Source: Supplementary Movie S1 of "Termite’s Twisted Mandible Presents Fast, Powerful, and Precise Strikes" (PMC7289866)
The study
The authors film soldiers of the soil-feeding termite Pericapritermes nitobei, whose two mandibles differ in shape (twisted left, curved right), to measure the velocity, force, precision and defensive use of their snaps.

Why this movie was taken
It records a single snap by one wild-collected soldier in a petri dish lined with filter paper, so that the angular velocity of the mandible can be measured. There is no stain or marker: it is a single-panel greyscale view under very bright light (about 85,000 lux). It was filmed at 460,830 frames per second, about 2.17 µs per frame, at 128 × 128 pixels, then scaled up and sharpened, so fine edges may be processing artefacts. The printed clock runs from 2.17 to 598.92 µs. There is no scale bar; in this species the anterior rotating part of the left mandible is about 1 mm long.

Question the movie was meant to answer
How does each mandible move during a snap, how fast, and for how long?

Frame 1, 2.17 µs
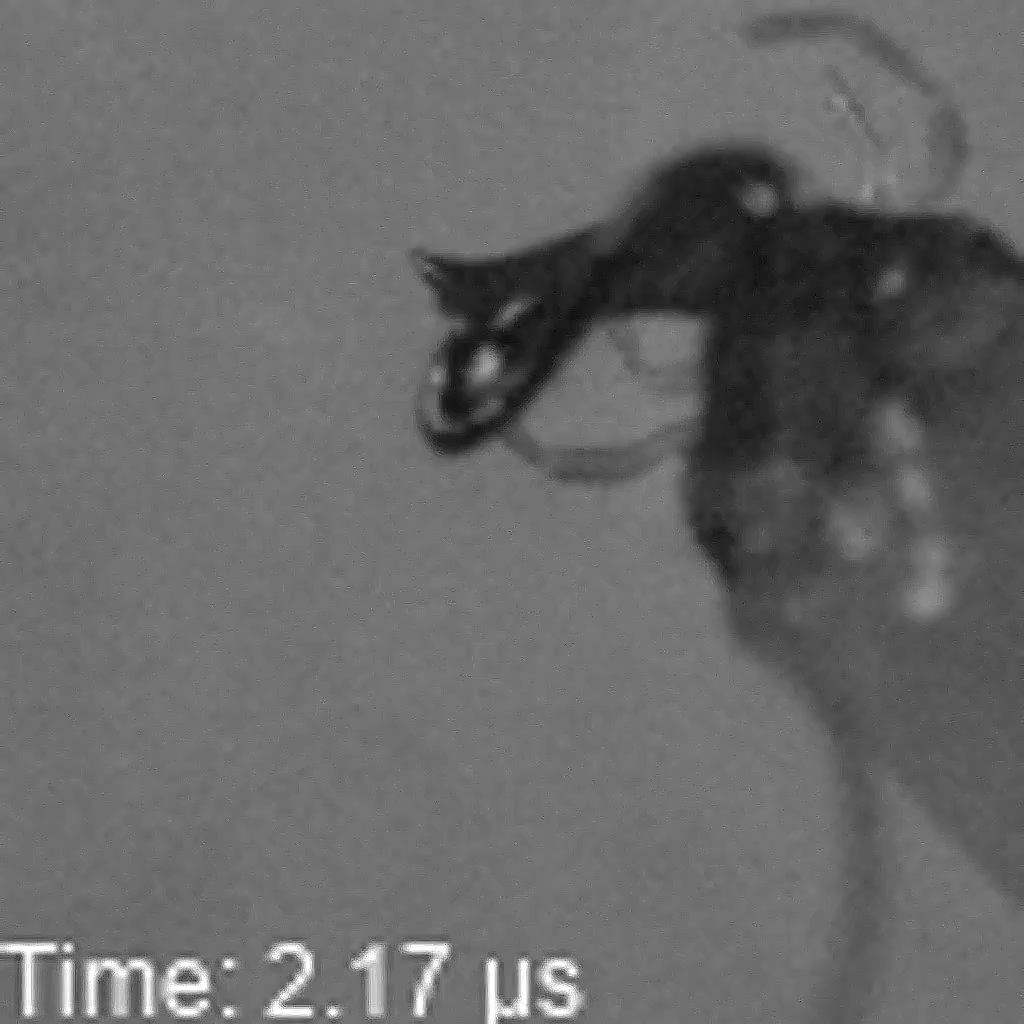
The system is a spring made of cuticle: the soldier's two hardened mandibles, hinged to a heavy head capsule that houses the closer muscles. In snapping termites generally, these muscles press the crossed mandibles together relatively slowly, so that the jaws jam and bend and store elastic energy. When one slips past the other, the cuticle recoils far faster than any muscle could shorten. In asymmetric species the twisted left mandible is thought to be the main spring and striker, while the curved right one serves mostly as the brace it slips from. A blow like this can knock away an ant or rival termite in a narrow tunnel. At about 2 µs per frame, the recording can test how each mandible moves, how fast and for how long.

Here the soldier appears cocked, just before release. The mandibles lie overlapped in front of the head, one ending in a pointed, notched tip and the other in a rounded, glossy end, and they seem to press together where they cross. No edge on them shows the smear expected of a fast strike. The load itself is invisible, so stored strain is inferred from this posture. I can't yet assign left and right securely; which mandible moves should help. The antennae are held curved beside the head.

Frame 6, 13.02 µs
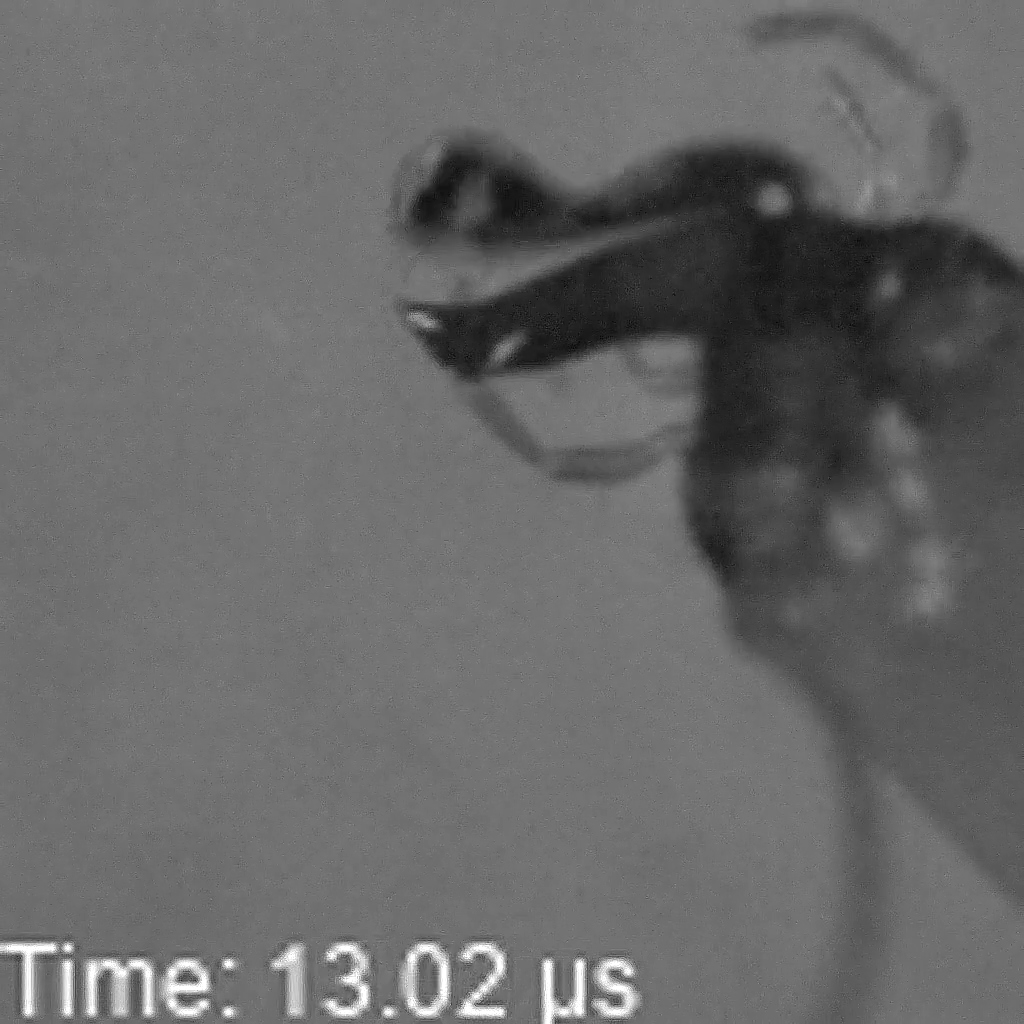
The spring has been released: the round-tipped mandible slips past the notched one and its front part recoils across the midline while the head stays still. Almost nothing shifts by 4.34 µs. By 6.51 µs the tip is creeping, by 8.68 µs it is level with its partner, and by 13.02 µs it is well clear on the other side, each step longer than the last. That acceleration fits bent cuticle giving up stored strain, since muscle cannot shorten appreciably in this time. The tip's smear supports real speed.

Seen from the bend at its base, the striker's end turns about 30° between 6.51 and 13.02 µs, half of it in the last 2.17 µs. That last step is about 1.2 × 10⁵ rad/s, or roughly 100 m/s if the front part is 1 mm long. The blade itself turns about 50°, more than its path, because it also unbends.

The notched mandible is thrown about 8° in the opposite direction, as expected when a loaded brace loses its partner's push. So both probably stored strain, unequally. The round-tipped striker is therefore probably the twisted left mandible and the notched one the right, on the basis of shape and motion rather than visible hinges.

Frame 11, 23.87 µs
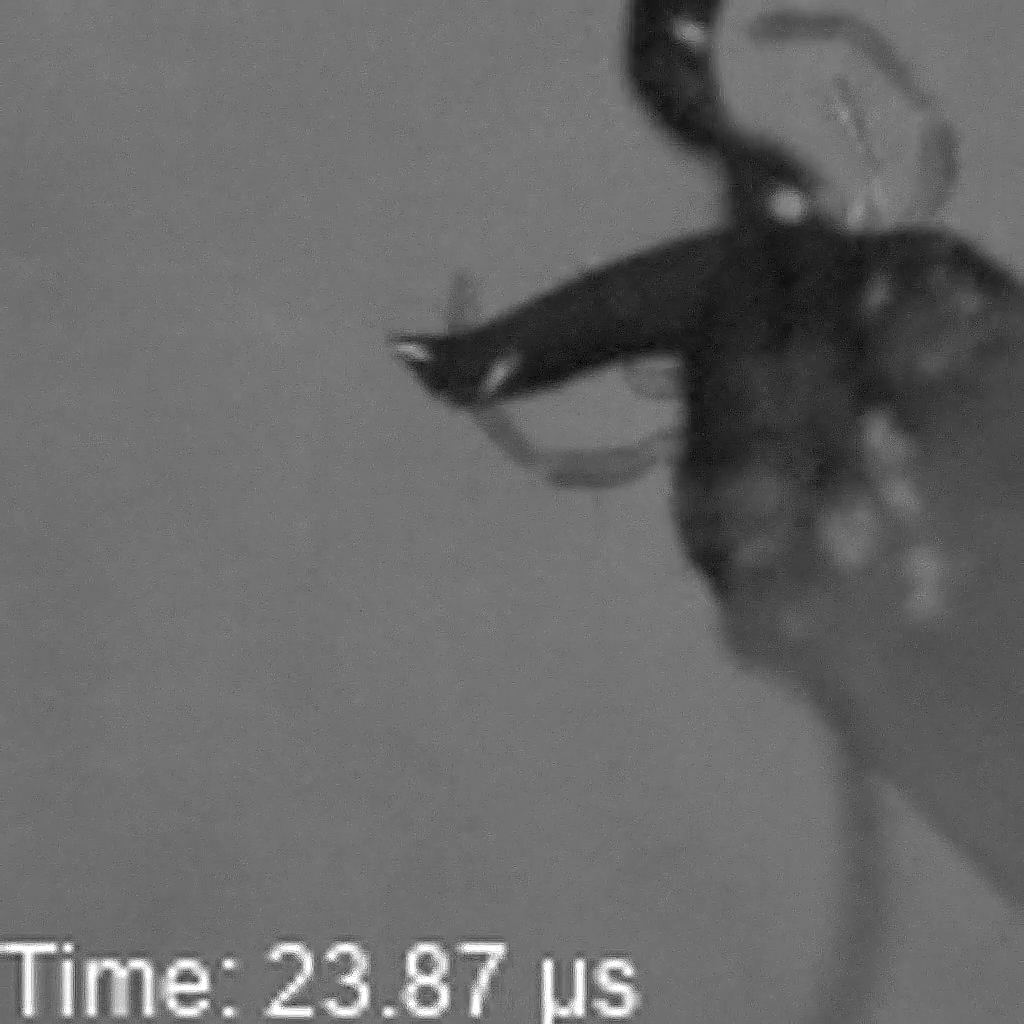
The striker swings on through open space and starts to slow, so its cuticle has probably given up most of its elastic energy. Its front part turns from roughly level with its base to almost at right angles to the notched mandible. Its shaft rotates about 12-15° per 2.17 µs until about 19.53 µs, a little over 10⁵ rad/s at its fastest, then by clearly smaller steps to 23.87 µs. The tip leaves view from 17.36 µs, so I judged the later angles from the shaft, which also smears less as it slows.

No target is struck, so something in the animal or the air must brake the swing. My guess is strain in the base and hinge, plus some drag.

The notched mandible keeps moving the opposite way, sweeping past the antenna behind it, but turns only about 5°, more than ten times less than the striker. The front of the head now lurches too, by about 0.05 mm if the striker's front part is 1 mm long. Much of the notched mandible's turn may therefore be recoil of the head against the swinging striker, added to a loaded brace relaxing.

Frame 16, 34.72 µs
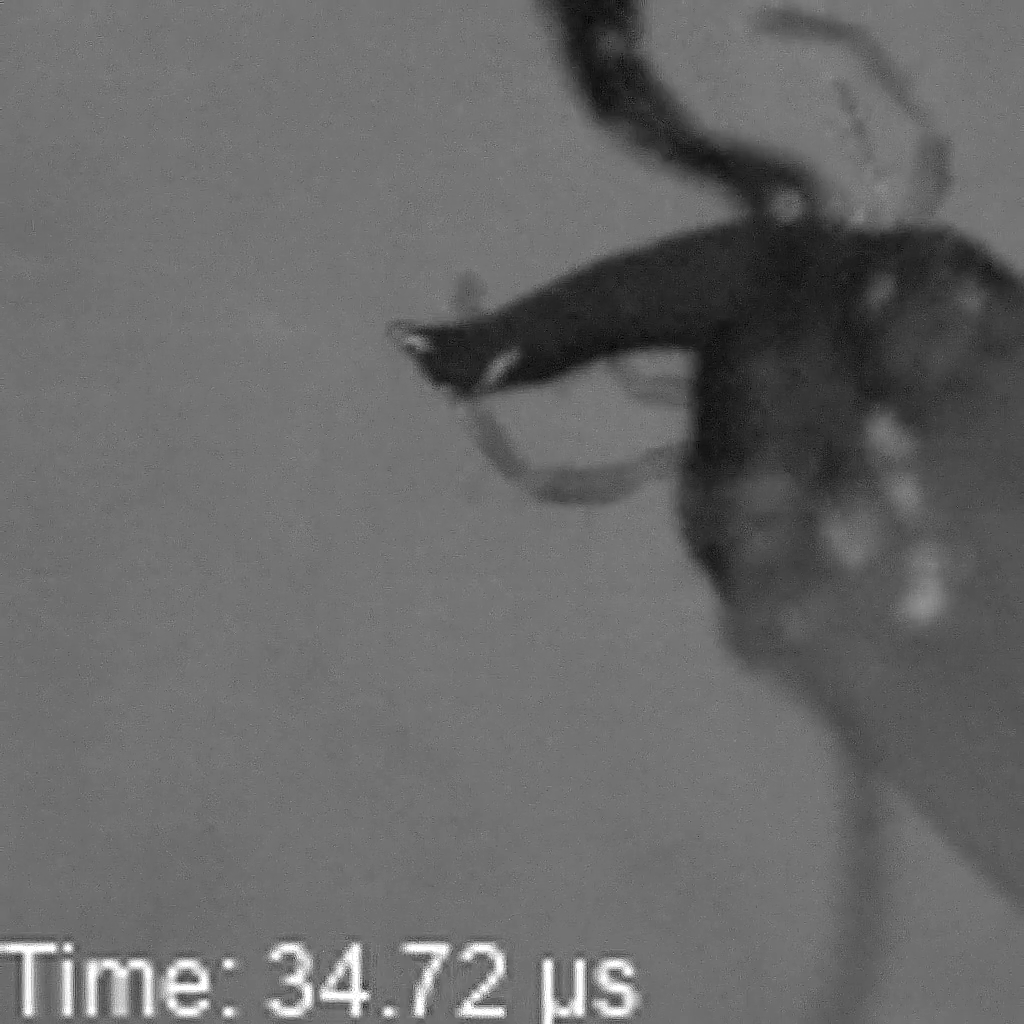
The striker reaches the end of its swing and springs back. It creeps forward until about 26.04-28.21 µs, has begun to reverse by 30.38 µs, then returns in growing steps toward its partner, blurring again as it speeds up. Its shaft has swung back roughly 15-20°, and its base looks more sharply bent. The forward strike therefore lasted only about 20 µs from the first visible creep.

This supports my guess about braking: drag could stop the striker but not throw it back, so the overshoot has probably strained the cuticle at the base and hinge, which now recoils. Contact with a stop at the base could add to the rebound, and because this mandible is twisted, some of the apparent turning may be rolling out of the plane.

The notched mandible also reverses, by only a few degrees toward the striker, and the front of the head moves back with it over the same few microseconds. Recoil of the head as the striker stops and reverses is thus at least as likely as a second jaw ringing by itself.

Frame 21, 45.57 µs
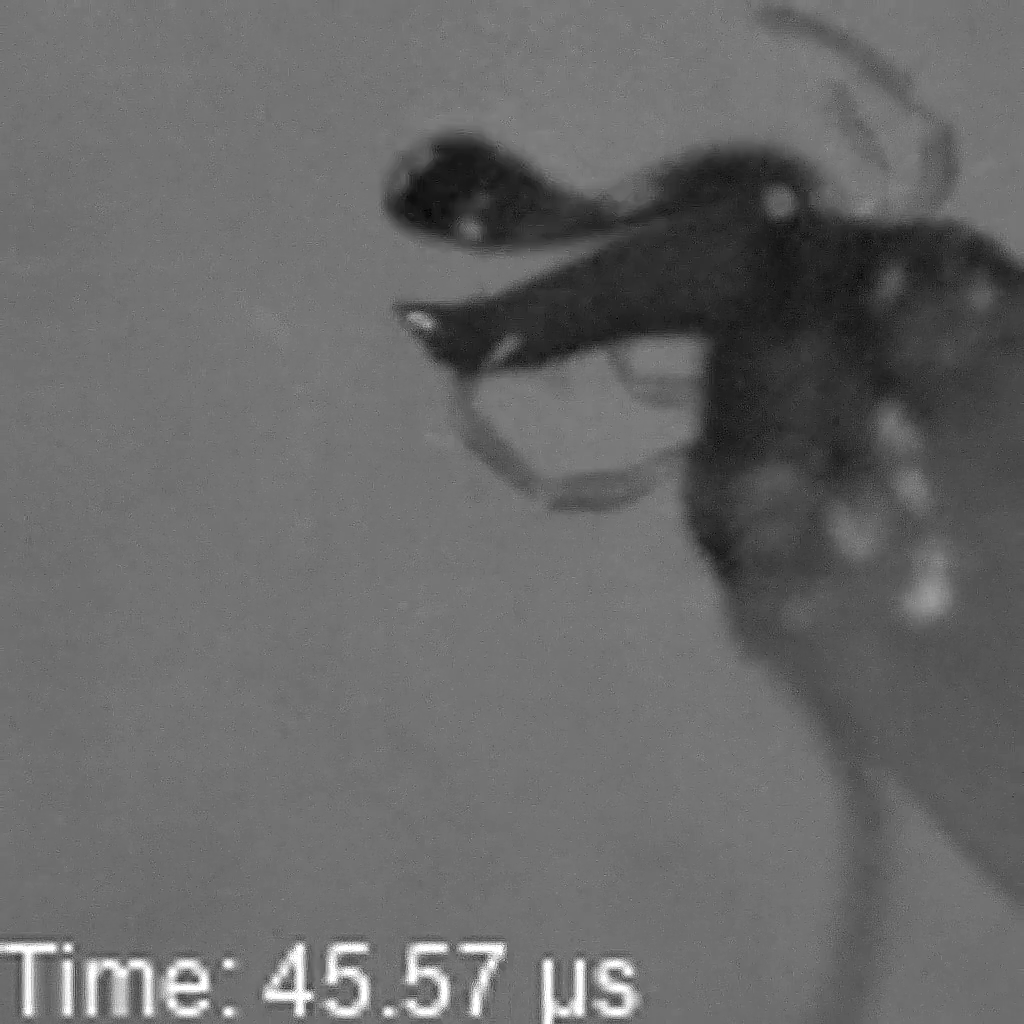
The striker is now rebounding as a flexible beam, its recoiling cuticle carrying it back toward its partner. Its rounded end swings back into view, and its front part turns about 45° in this interval. That is about 7 × 10⁴ rad/s, roughly half the forward speed and far too quick for muscle. If it moved as a rigid arm, the return would carry only about a quarter of the kinetic energy; the rest is probably still strain or vibration, or has been lost as heat and drag.

The striker's base bows outward into a hump while its mid-shaft narrows. The hump shows bending, and the narrowing may be the twisted blade rolling edge-on. This strengthens the case for distributed flexing over a simple bounce at the hinge. By 45.57 µs its shaft overlaps the notched mandible's edge, but this view cannot tell touching from crossing.

The notched mandible moves only about 3° toward the striker. The front of the head shifts slightly too, so part of this is probably whole-head recoil.

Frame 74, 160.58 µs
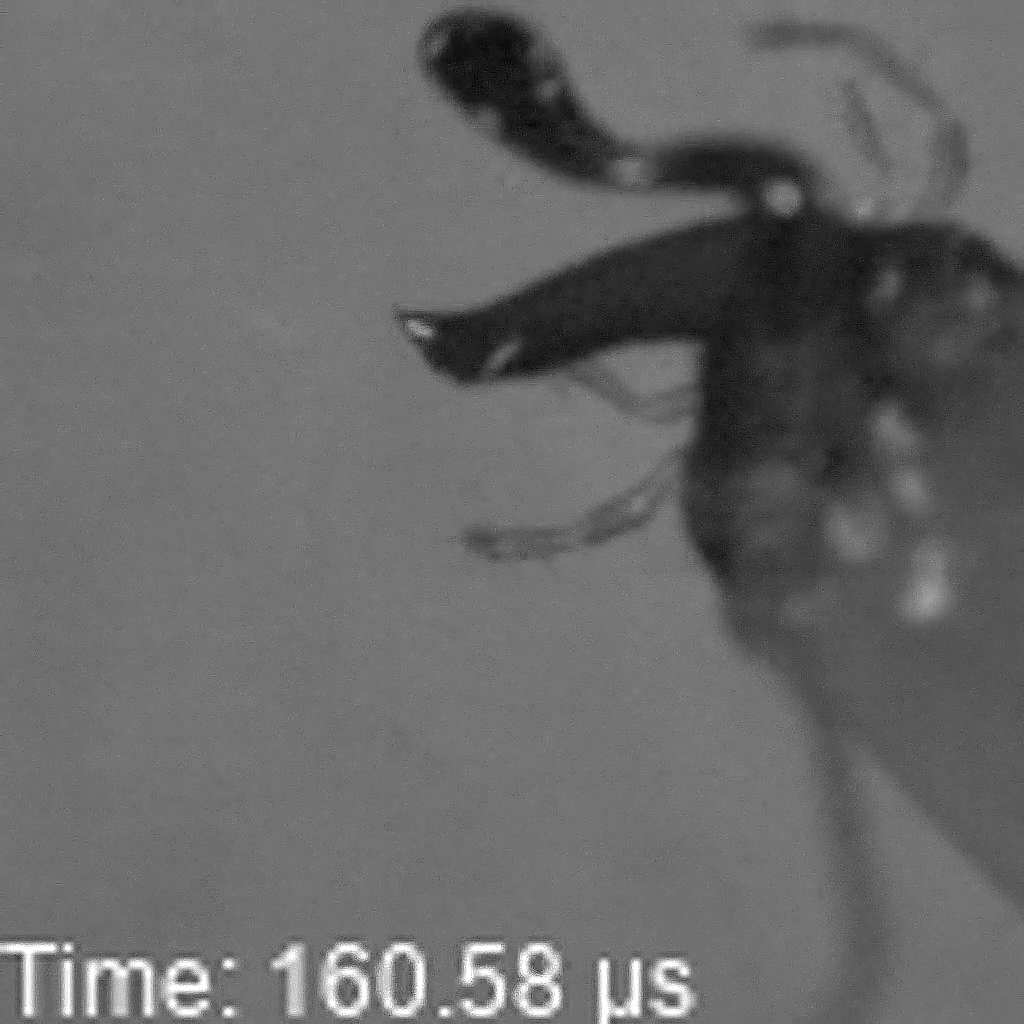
The striker is now ringing as an elastic beam, its twisted cuticle trading leftover strain for motion with no sign of muscle drive, but its rhythm is uneven. After the rebound ends near 48-50 µs, its shaft swings outward until about 69 µs, falters with only a small wobble from about 87 to 115 µs, then makes a larger swing: outward until about 132 µs, inward until about 152 µs, and outward again. The shaft turns about 30° in that inward swing, against less than 10° in the wobble.

A single damped spring cannot weaken and then strengthen. Two vibrations, perhaps bending and twisting, are therefore probably superposed; the glossy end rolls toward and away from us even while the shaft falters. A full swing out and back takes roughly 40 µs, so half fits the 20 µs forward strike, as if the snap were the first half-swing.

The notched mandible rocks about 3°, always opposite to the striker and in step with it, and the front of the head rocks too. That fits head recoil better than a second jaw ringing independently.

The antenna beside it slips its far end out from behind the notched mandible near 105 µs and uncurls, too fast for muscle. It was pushed aside mainly early and during the striker's second outward swing, when the head lurched, so head recoil is the likeliest kick, though jaw contact or moving air could add.

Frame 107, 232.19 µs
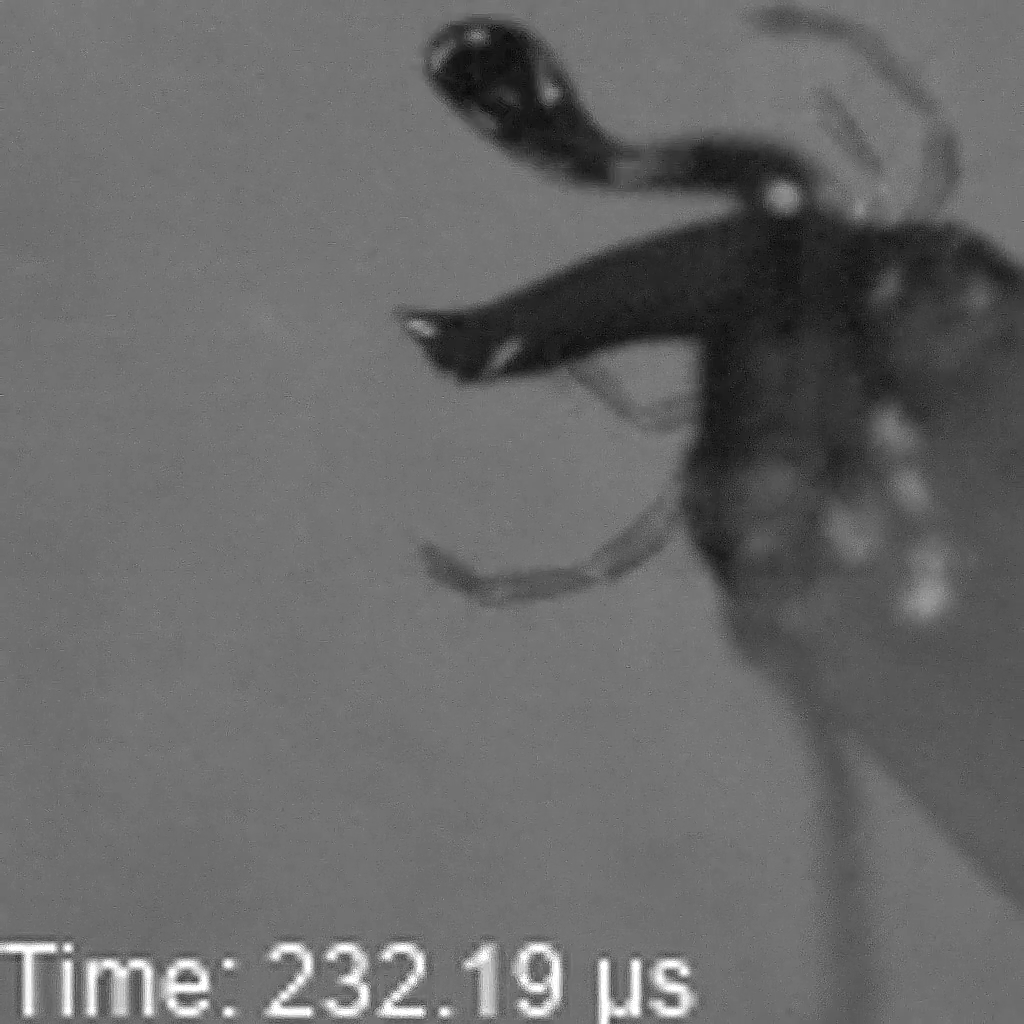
The striker is still ringing freely, and its burst of large swings has passed its peak. It reaches its outward limit near 174 µs, its inward limit near 193 µs and its outward limit near 215 µs, and has come almost to its inward limit again by 232 µs. Like limits are thus about 41 µs apart, with no sign of muscle drive.

Its shaft turns about 34°, then 29°, then 19° in these successive swings. The first was larger than the 30° swing before it, so this is not plain damping. It fits two superposed vibrations that reinforced each other near 175 µs and are now slipping out of step, while internal friction in the cuticle, losses at the hinge and air drag probably drain energy throughout. The base still humps on the inward swing and straightens on the outward one as the glossy end turns, so bending continues, probably with twisting.

The striker swings about a position well clear of its partner, probably its unloaded shape. The notched mandible and the front of the head keep rocking slightly against it, by up to about 3° and less as the swings shrink. The antenna on that side keeps unfurling without following the striker's rhythm, which suits slow inertial drift after an earlier kick.

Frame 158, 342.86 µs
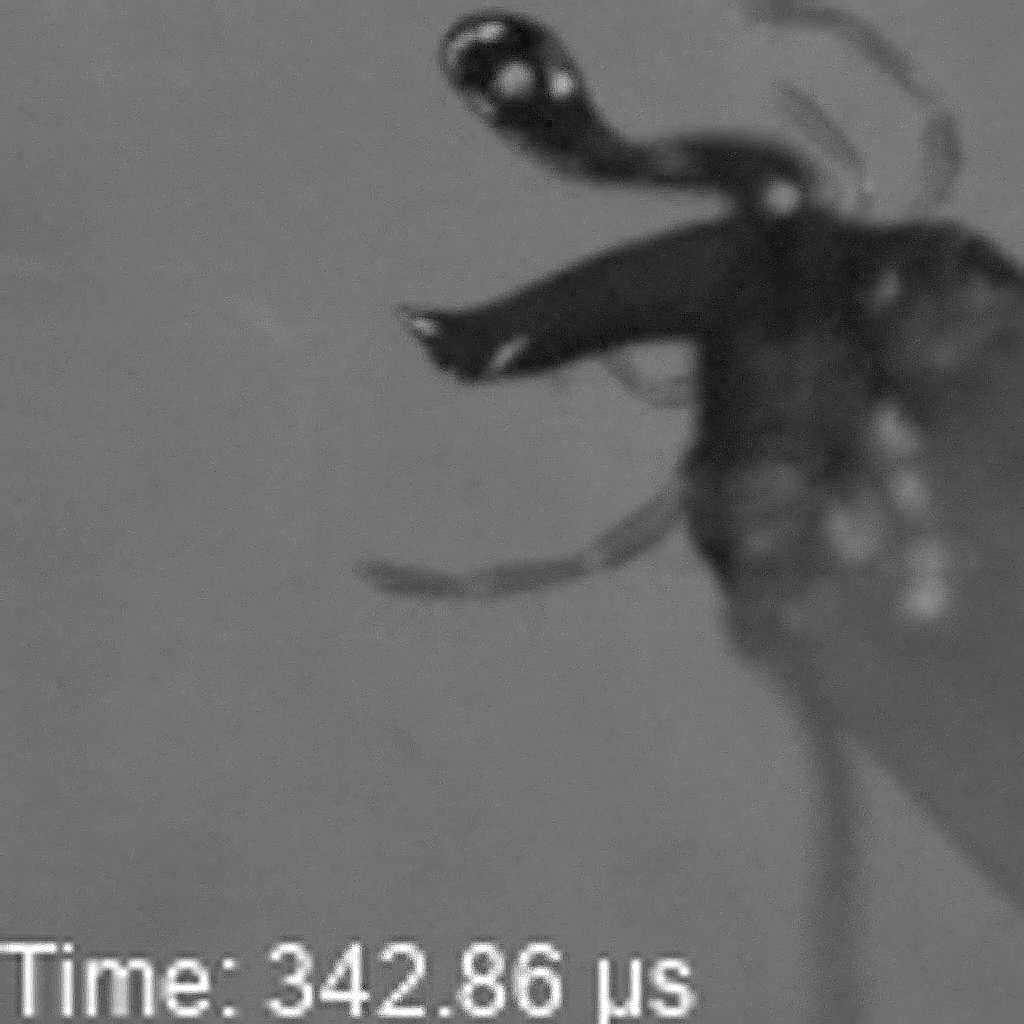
The striker's ringing fades almost to nothing at the shaft and then revives, as two vibrations of its cuticle slip out of and back into step. From about 250 to 280 µs the shaft holds within about 1°, although the rounded end goes on rolling and shifting. It then swings inward until about 295 µs, outward until about 317 µs and inward until about 336 µs, and is moving outward again by 342.86 µs. The revived swings are about 14° and 17°.

This lull comes about 165 µs after the first, near 100 µs. Two damped vibrations with periods near 47 and 37 µs (about 21 and 27 kHz) reproduce the motion to within about a degree and would beat at just this interval, whereas one cannot. Bending and twisting of the twisted blade are the likely pair, though this view cannot prove which is which. The new burst is about half the size of the last, so energy is being lost overall, without fresh muscle drive.

The notched mandible rocks only 1-2° against the striker. The antenna on its side reaches farther forward, and a slender curved appendage behind that mandible, perhaps a palp, has drifted back: probably slow inertial aftermath of the snap.

